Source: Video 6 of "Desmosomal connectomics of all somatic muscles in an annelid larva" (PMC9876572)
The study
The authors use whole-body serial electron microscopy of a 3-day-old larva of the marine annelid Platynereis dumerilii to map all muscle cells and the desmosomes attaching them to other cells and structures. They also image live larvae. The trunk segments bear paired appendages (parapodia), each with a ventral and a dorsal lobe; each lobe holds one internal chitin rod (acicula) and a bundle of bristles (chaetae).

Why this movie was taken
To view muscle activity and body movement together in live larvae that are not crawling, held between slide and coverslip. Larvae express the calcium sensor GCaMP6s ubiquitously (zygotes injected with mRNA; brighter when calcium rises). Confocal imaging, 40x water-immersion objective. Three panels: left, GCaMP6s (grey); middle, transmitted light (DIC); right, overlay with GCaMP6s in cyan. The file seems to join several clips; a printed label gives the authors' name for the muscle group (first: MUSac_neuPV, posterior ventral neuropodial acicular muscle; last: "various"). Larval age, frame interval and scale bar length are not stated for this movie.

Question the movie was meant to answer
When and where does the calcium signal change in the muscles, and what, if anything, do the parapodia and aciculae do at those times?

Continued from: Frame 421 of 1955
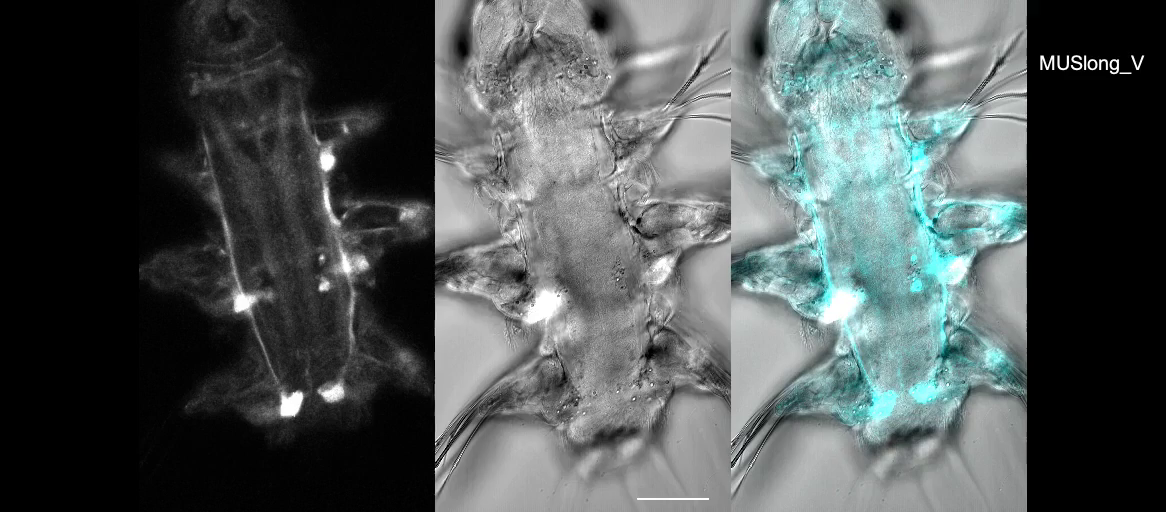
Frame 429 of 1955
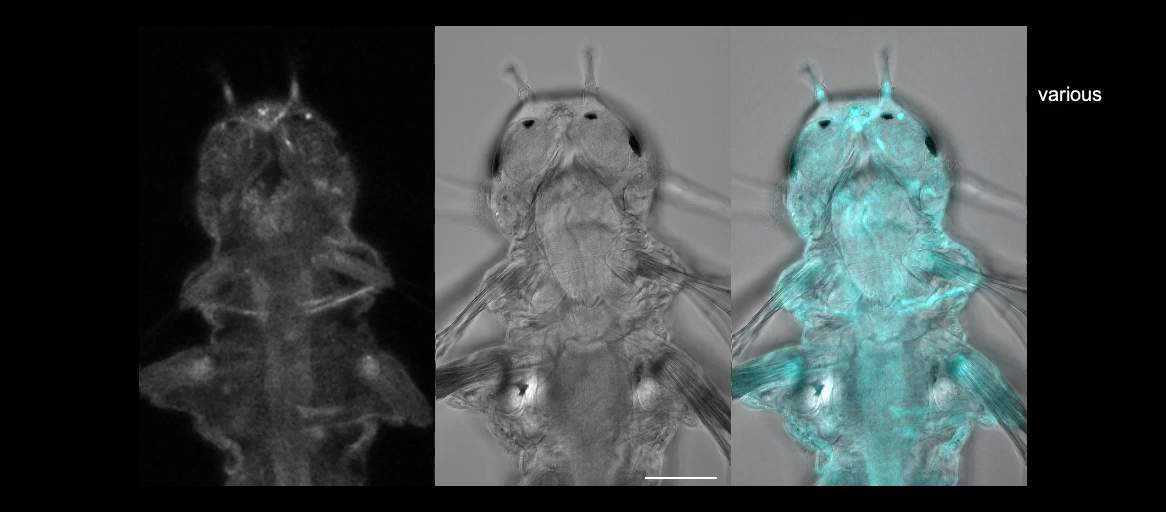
Posterior oblique muscles are probably already partly active as a new clip opens, labelled "various", so differences from the last view are not responses. GCaMP6s marks thin fibres from beside the midline to the rear wall of both front parapodia. On one side two parallel strands shine clearly; the partner fibre is dimmer. This is the course of MUSob-post_neuV in the second clip, where such a fibre lit during a tailward stroke. The chaetae here also angle tailward, which fits a sustained pull, although resting posture or higher sensor content could look the same.

Behind one second parapodium, fainter strands suggest a serially repeated set. No bright longitudinal fibre runs along either flank, and the trunk is straight, in keeping with little ventral longitudinal drive in this plane.

The broad, diffuse midline band is probably the ventral nerve cord. It, the antennae and the spots at the head's front may simply show baseline signal. If the oblique fibres are active, their fading should let the lobes swing headward.

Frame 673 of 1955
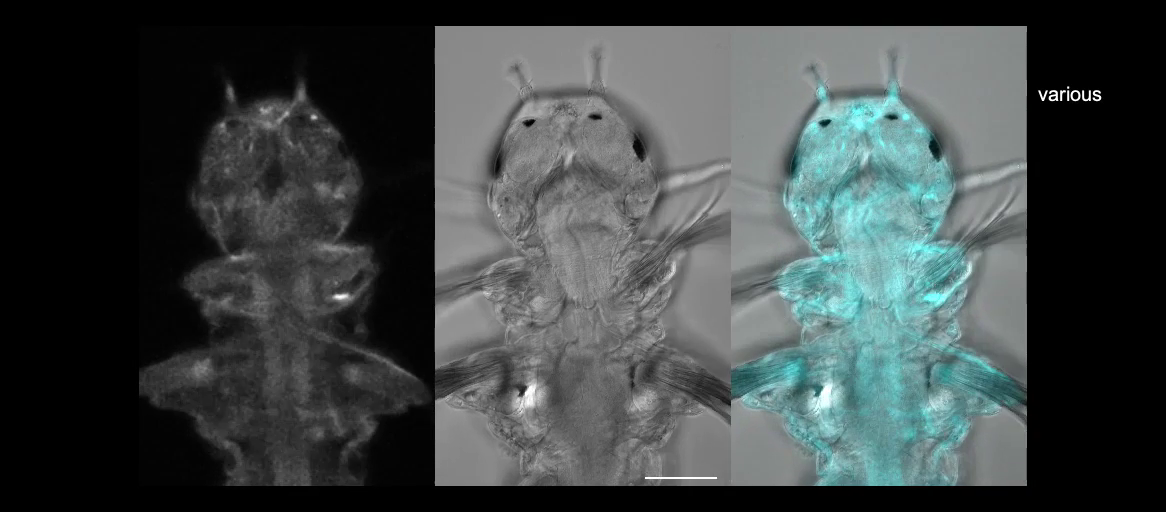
The larva goes from slow release into an active stroke cycle, with posterior and anterior muscles taking turns. First, the brighter front oblique loses its GCaMP6s signal and its lobe eases headward, while the partner fibre stays steadily, faintly lit and its lobe holds its tailward angle. That meets the prediction that the oblique had been holding the lobe back, and suggests tonic contraction on the partner side.

After a long quiet phase, posterior obliques fire in both segments, most strongly on the first-released side, where both parapodia sweep tailward until the chaetae lie along the flank. The other side's fibres brighten too but move their lobes little. The front lobe there was already held far tailward, so it may have had little travel left; force or load may also differ.

As the swept front lobe eases back, a thin strand lights behind its sac's inner end while its posterior oblique is still bright, so antagonist signals overlap. Both front parapodia then swing headward. The front edges of their bases brighten, and the strand becomes a short, thick patch, fitting anterior oblique and MUSac_neuPV acting together. On that side, a thin fibre now runs from near the midline to the front of the second parapodium as it swings further out. Active recovery is therefore likelier here than recoil alone.

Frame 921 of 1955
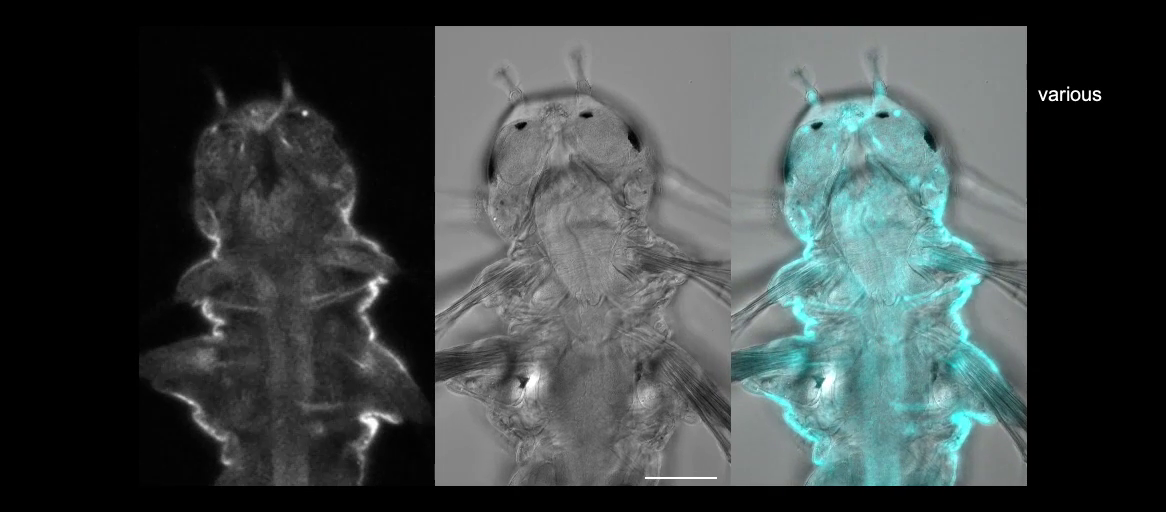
The larva completes its recovery stroke and then shows calcium responses on two timescales. The second front parapodium first finishes swinging headward to nearly straight out, with a bright bar at the front of its base, probably anterior oblique; thin fibres to the front of both second parapodia are faintly lit. The muscles then go quiet and both front lobes ease back tailward.

Next, with little movement, GCaMP6s rises gradually along the body margin, first behind the head, then between the parapodia and on the second parapodium of one flank, with the matching parts of the other flank later. The rise is slow, patchy, sustained and broadly front to back, and follows the surface, so it probably lies in epidermal cells, perhaps spreading through gap junctions or triggered by compression or the preceding burst. Focus drift is less likely while the DIC outlines stay fairly steady, and this makes activity more plausible for the brightened edge in the first clip.

Later, posterior obliques fire on both sides of the front segment and on one side of the second. One front lobe tips tailward and stays there with its fibre steadily lit. The other sweeps tailward, its rear wall bunching where the fibre attaches, then swings partly back while its two strands remain bright, again showing that signal outlasts the stroke.

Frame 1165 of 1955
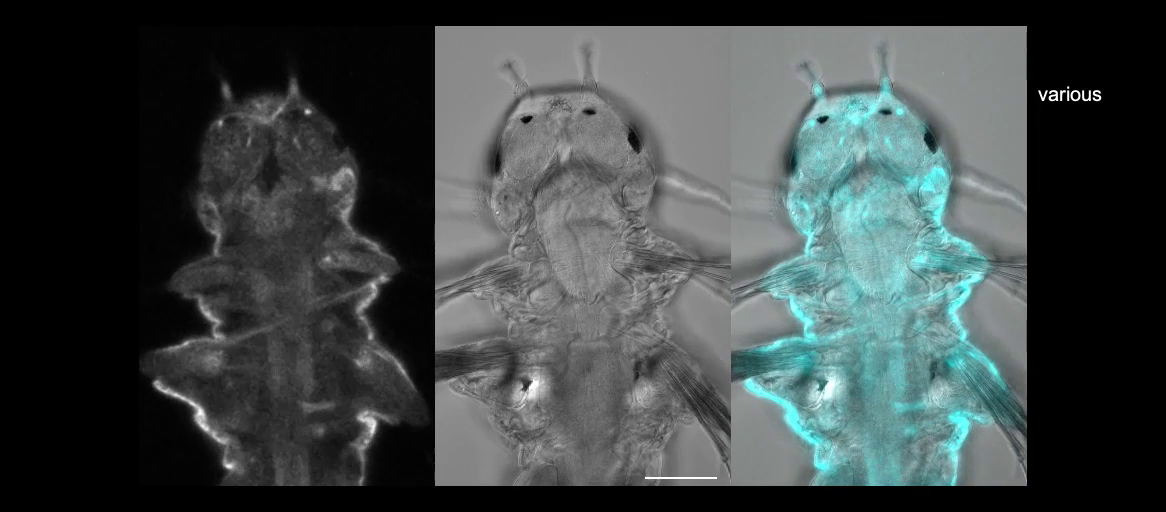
One front parapodium is held tailward by steady posterior oblique activity while its partner beats, until a rapid headward recovery ends the hold. On the held side, the thin posterior oblique keeps its modest GCaMP6s signal and the chaetae stay swept back, fitting a tonic contraction. The fibre that fades first belongs to the other lobe, which has already returned most of the way. That lobe then makes repeated short tailward strokes, each followed by flares of its posterior oblique, with weaker signal in the second segment behind. In the clearest ones the chaetae tip tailward in the image before the fibre brightens fully, so GCaMP6s probably lags force.

Both front parapodia then swing headward. The held lobe moves furthest, about 45°, until its chaetae point straight out, and its posterior oblique dims afterward; no acicular strand lights there, so release and recoil may contribute. The beating lobe moves less, yet shows a bright strand on the expected MUSac_neuPV course while its posterior oblique is also lit, suggesting antagonists overlap. It soon strokes tailward once more.

With the recovery, a fibre to the front of the opposite second parapodium lights, probably its anterior oblique, lining up across the midline with the beating side's posterior oblique: a diagonal pairing that could coordinate neighbouring segments. Marginal epidermal signal first extends along the remaining second parapodium, then declines, while a rounded patch at one rear side of the head brightens; its cell type is unclear.

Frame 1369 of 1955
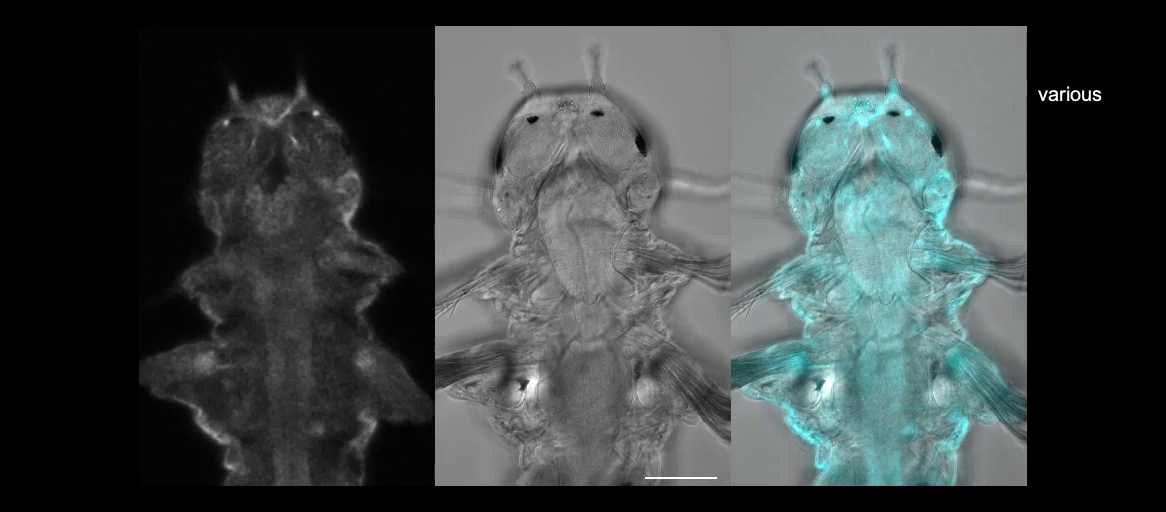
Posterior obliques on one side power a one-sided tailward stroke, followed by slower recovery. The proposed diagonal pair separates first: the fibre to the front of the opposite second parapodium fades, while the front posterior oblique stays lit and its lobe makes only small tips. The chaetae then sweep tailward, and the oblique becomes short, thick and intensely bright as the lobe folds inward; movement is again visible before the signal reaches full strength. Posterior fibres in the second segment behind also brighten as its chaetae move closer to the flank, whereas the opposite parapodia barely move during the stroke. The diagonal link is therefore, at most, transient, and same-side recruitment dominates this stroke. A long appendage beside the head, probably a tentacular cirrus, swings tailward too.

The front lobe then returns in steps as its oblique lengthens and dims. No bright anterior oblique or acicular fibre accompanies this return, so recoil fits better here than in the previous recovery, although muscles outside the plane could contribute. The second-segment fibre fades last. Marginal epidermal signal declines throughout. The rounded patch at the head's rear brightens further before it, too, fades, so it runs on a later schedule. Both changes are much slower than the muscle stroke, consistent with slow calcium handling in non-muscle cells.

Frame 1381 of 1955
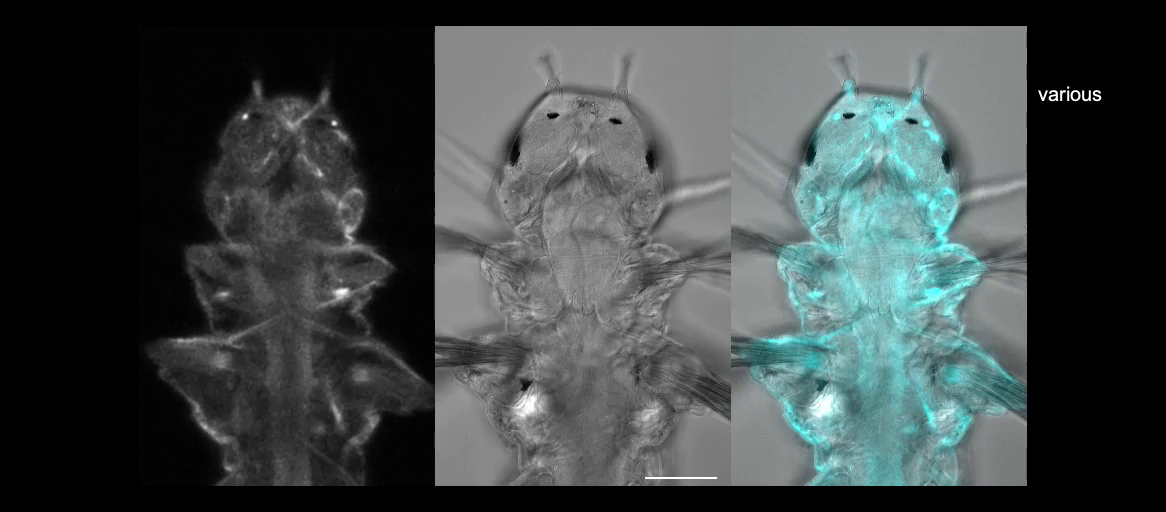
The larva launches a headward recovery stroke that starts on one front side and passes to the other. The first front parapodium swings its chaetae headward as a short, thick patch of GCaMP6s signal flares behind its sac's inner end, on the expected MUSac_neuPV course. Its partner follows, ending with chaetae angled headward as a smaller patch lights there. By then the first lobe has eased partly back although its patch remains bright, again suggesting that signal outlasts shortening; its posterior oblique has also lit, so an antagonist may already be checking the swing. Active acicular pull therefore fits this recovery better than the recoil favoured last time.

The second segment joins through thin fibres running from the midline to the front of both parapodia, probably anterior obliques. The brighter one serves the lobe that swings to nearly straight out, and it rises together with the diagonal front posterior oblique. Opposite, the lobe moves outward, then partly back; a strand running tailward and outward from near its sac's inner end has also brightened. That is the course MUSac_neuPV took in the front segment, so it is probably its serial counterpart, helping the anterior oblique rather than opposing it. Brighter streaks beside the mouth and shifting cirri hint at wider motor drive, though the head moves too.

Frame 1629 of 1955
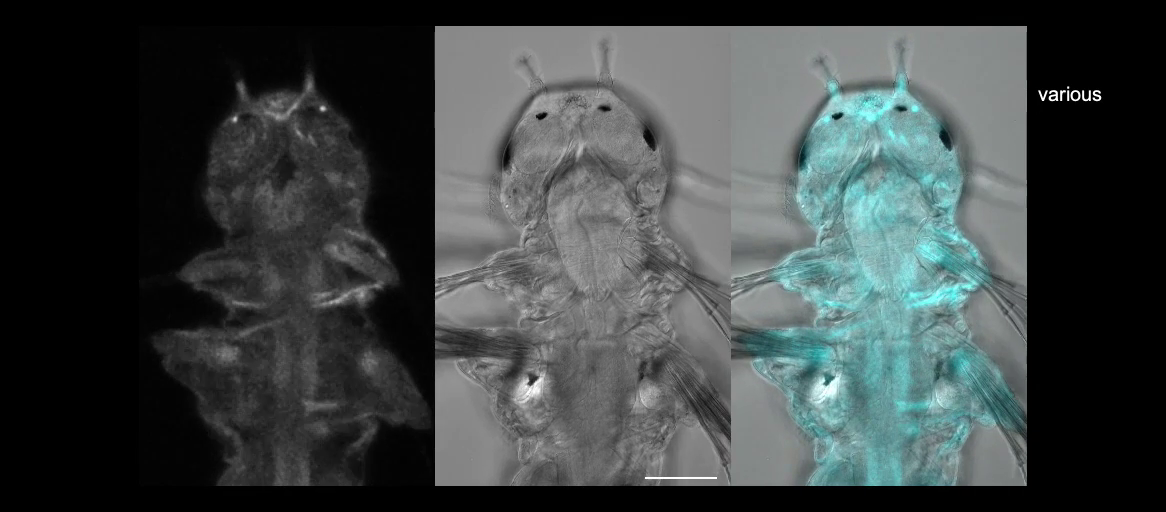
The larva passes from recovery through a quiet spell into another mostly one-sided tailward stroke. Both front parapodia ease from their headward posture to nearly straight out. On the first-moving side the acicular patch does not simply go dark: it draws out into a thin strand that meets the lit posterior oblique in a V before both fade, fitting a muscle being stretched while its calcium signal, or some tension, persists. A thin head fibre behind the mouth also lights briefly.

During the pause, a compact GCaMP6s patch flares on the rear wall of that lobe, lasts much of the spell and partly fades while the lobe barely moves. When the posterior oblique lights later, it appears as a separate line along the patch's edge, so a local rise in an epidermal or gland cell is likelier than muscle activity.

That lobe then sweeps tailward as its posterior oblique lights from near the midline to the rear wall. Posterior fibres brighten in the second segment behind it as its chaetae also draw toward the flank. Later the opposite front oblique glows weakly and its lobe tips slightly tailward, so the second side joins late, as the first lobe begins to return.

The second parapodium diagonally opposite stays out, its anterior oblique faintly lit for much of the pause. The diagonal pair is therefore not strictly coupled. Marginal epidermal signal returns to baseline.

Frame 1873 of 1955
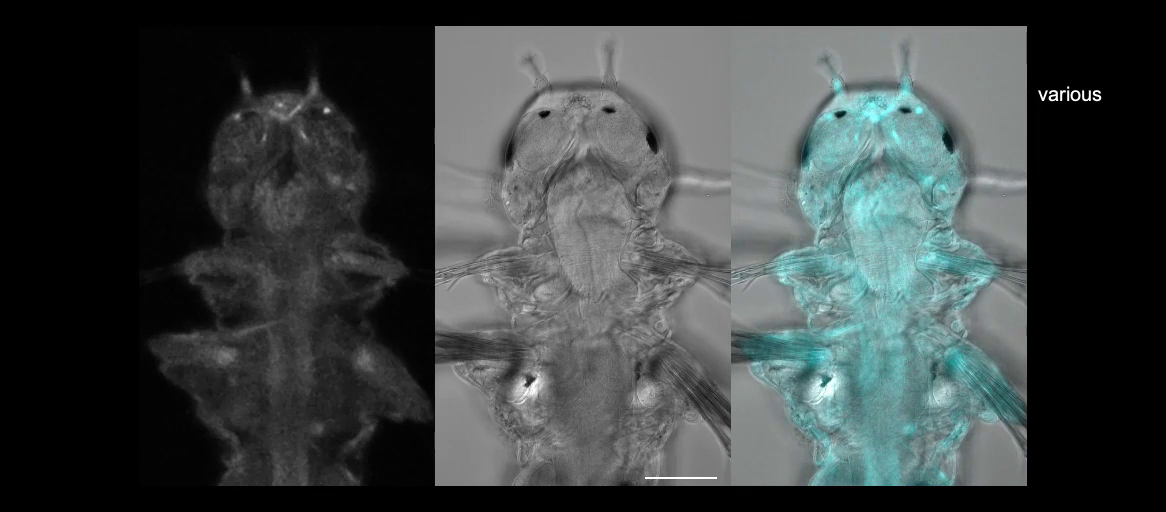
The larva winds down from its one-sided stroke into a quiet posture, interrupted by one weaker stroke. The stroke side's front posterior oblique loses GCaMP6s signal as its lobe swings back outward. Its late-joining partner fibre peaks afterward, then fades as that lobe eases headward. The stroke side's chaetae then tip tailward again by about 30°, less than half the previous sweep, and the posterior obliques brighten in both segments just afterward. The front fibre stays long and thin, and the lobe folds little. This probably reflects weaker drive, and the delay again fits a sensor that lags force. After this signal fades, the front chaetae settle closer to straight out without an obvious acicular or anterior oblique flare, so passive recoil fits best.

One fibre stays active: the probable anterior oblique of the second parapodium diagonally opposite remains lit, and that lobe stays straight out while its partner remains angled tailward. This fits tonic holding, although resting stiffness could suffice. A streak at the rear side of the head flares briefly, probably a head muscle firing, without a parapodial stroke.

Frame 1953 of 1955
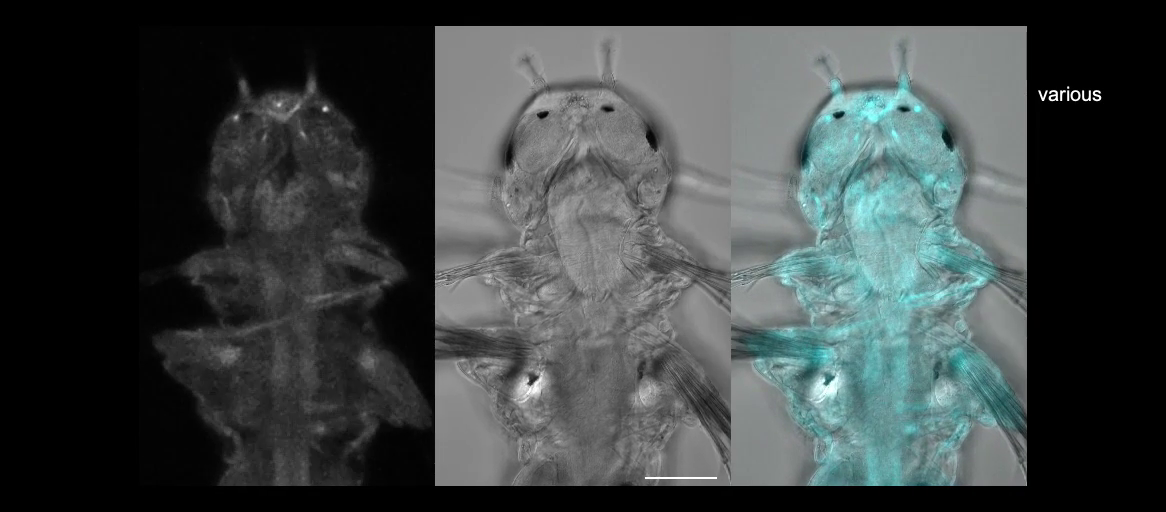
The larva makes one last one-sided tailward stroke and mostly recovers. The front lobe begins to tip tailward before its posterior oblique clearly brightens, probably because GCaMP6s lags force, although an unseen muscle could start the movement. The fibre then becomes short, thick and intensely bright as the chaetae sweep toward the flank. Posterior fibres in the second segment behind light with it, and those chaetae are also drawn inward, supporting same-side recruitment. The opposite parapodia barely move.

As the front oblique lengthens, its lobe swings back nearly to its starting angle while the fibre is still lit; with no acicular flare, recoil against declining force remains the simplest explanation. The second-segment signal fades too.

The diagonally opposite second parapodium stays out, its anterior oblique faintly lit throughout. This fibre again lines up with the front oblique across the midline, but only the latter fired afresh, so the two overlap without sharing an onset. A head-side streak brightens late, again without its own stroke.

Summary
Each parapodium behaves as a lever in a soft body: acicular muscles tip its internal rod while oblique muscles pull its walls. In the first clip, paired fibres, probably MUSac_neuPV, brightened by frame 21 as two parapodia swung headward; activity later faded and the lobes settled partly or fully back. MUSob-post_neuV lit during a tailward stroke by frame 181, then dimmed as the lobe recovered by frame 241. Both front parapodia swung headward with simultaneous anterior oblique signal in two segments, part of a broad burst that included midline and head muscles (249–361). Ventral longitudinal fibres fired alternately on the two flanks, then together, as the trunk bent (369–421).

In the last clip (429–1953), posterior obliques powered repeated tailward strokes, mostly on one side, while the opposite front lobe was twice held tailward with its fibre steadily lit. Some recoveries came with acicular and anterior oblique signal, whereas others showed none in this plane and fit elastic recoil. A much slower calcium rise also passed along the body margin. Times are frame numbers because the interval is unknown, and clips may show different larvae.

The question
The movie answers it partly. Muscle calcium rises fibre by fibre, and the direction of movement usually suits the fibre's course: headward swings with acicular signal (frames 1–21, 1381), tailward strokes with posterior oblique signal (165–181, 1113–1145, 1269, 1609, 1897), and trunk bending with longitudinal signal (369–421). The posterior oblique clip is the clearest case.

Timing is looser. In several strokes the chaetae tip before the fibre brightens fully (997, 1249, 1677, 1885), and signal can peak or persist while the lobe is already swinging back (181, 1005, 1117), as expected if GCaMP6s lags force. The aciculae are mostly inferred from their chaetal sacs, fibre identities rest on labels and course, and neither sampling nor sensor speed establishes cause or true onset order.

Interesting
A slow, patchy calcium rise began behind the head soon after a strong burst (from about 700), extended broadly front to back until about 1030, and was near baseline by about 1550. It may be an epidermal response to compression or to the burst, perhaps spread through gap junctions. I am fairly confident that it is separate from muscle activity, but not of its cell type or trigger. Epidermal GCaMP, graded compression and gap-junction block would test this.

A posterior oblique aligned across the midline with the probable anterior oblique of the opposite next segment. The two rose together in two recoveries (about 1117 and 1377), but the posterior oblique fired without it in other strokes (1005, 1269, 1609, 1897). This could brace neighbouring segments diagonally; functional coupling is at best conditional. Connectome tracing, single-muscle ablation and imaging during crawling would help.

One front lobe stayed tailward with modest, steady posterior oblique signal (429–613, 849–1117) while its partner moved, and acicular and posterior oblique fibres of one lobe were sometimes lit together (649, 1125, 1389). The larva may combine tonic holding, phasic strokes and co-contraction, although slow sensor decay could mimic overlap. My confidence is moderate. Fast volumetric calcium imaging with acicula tracking, under varied confinement, would separate these.

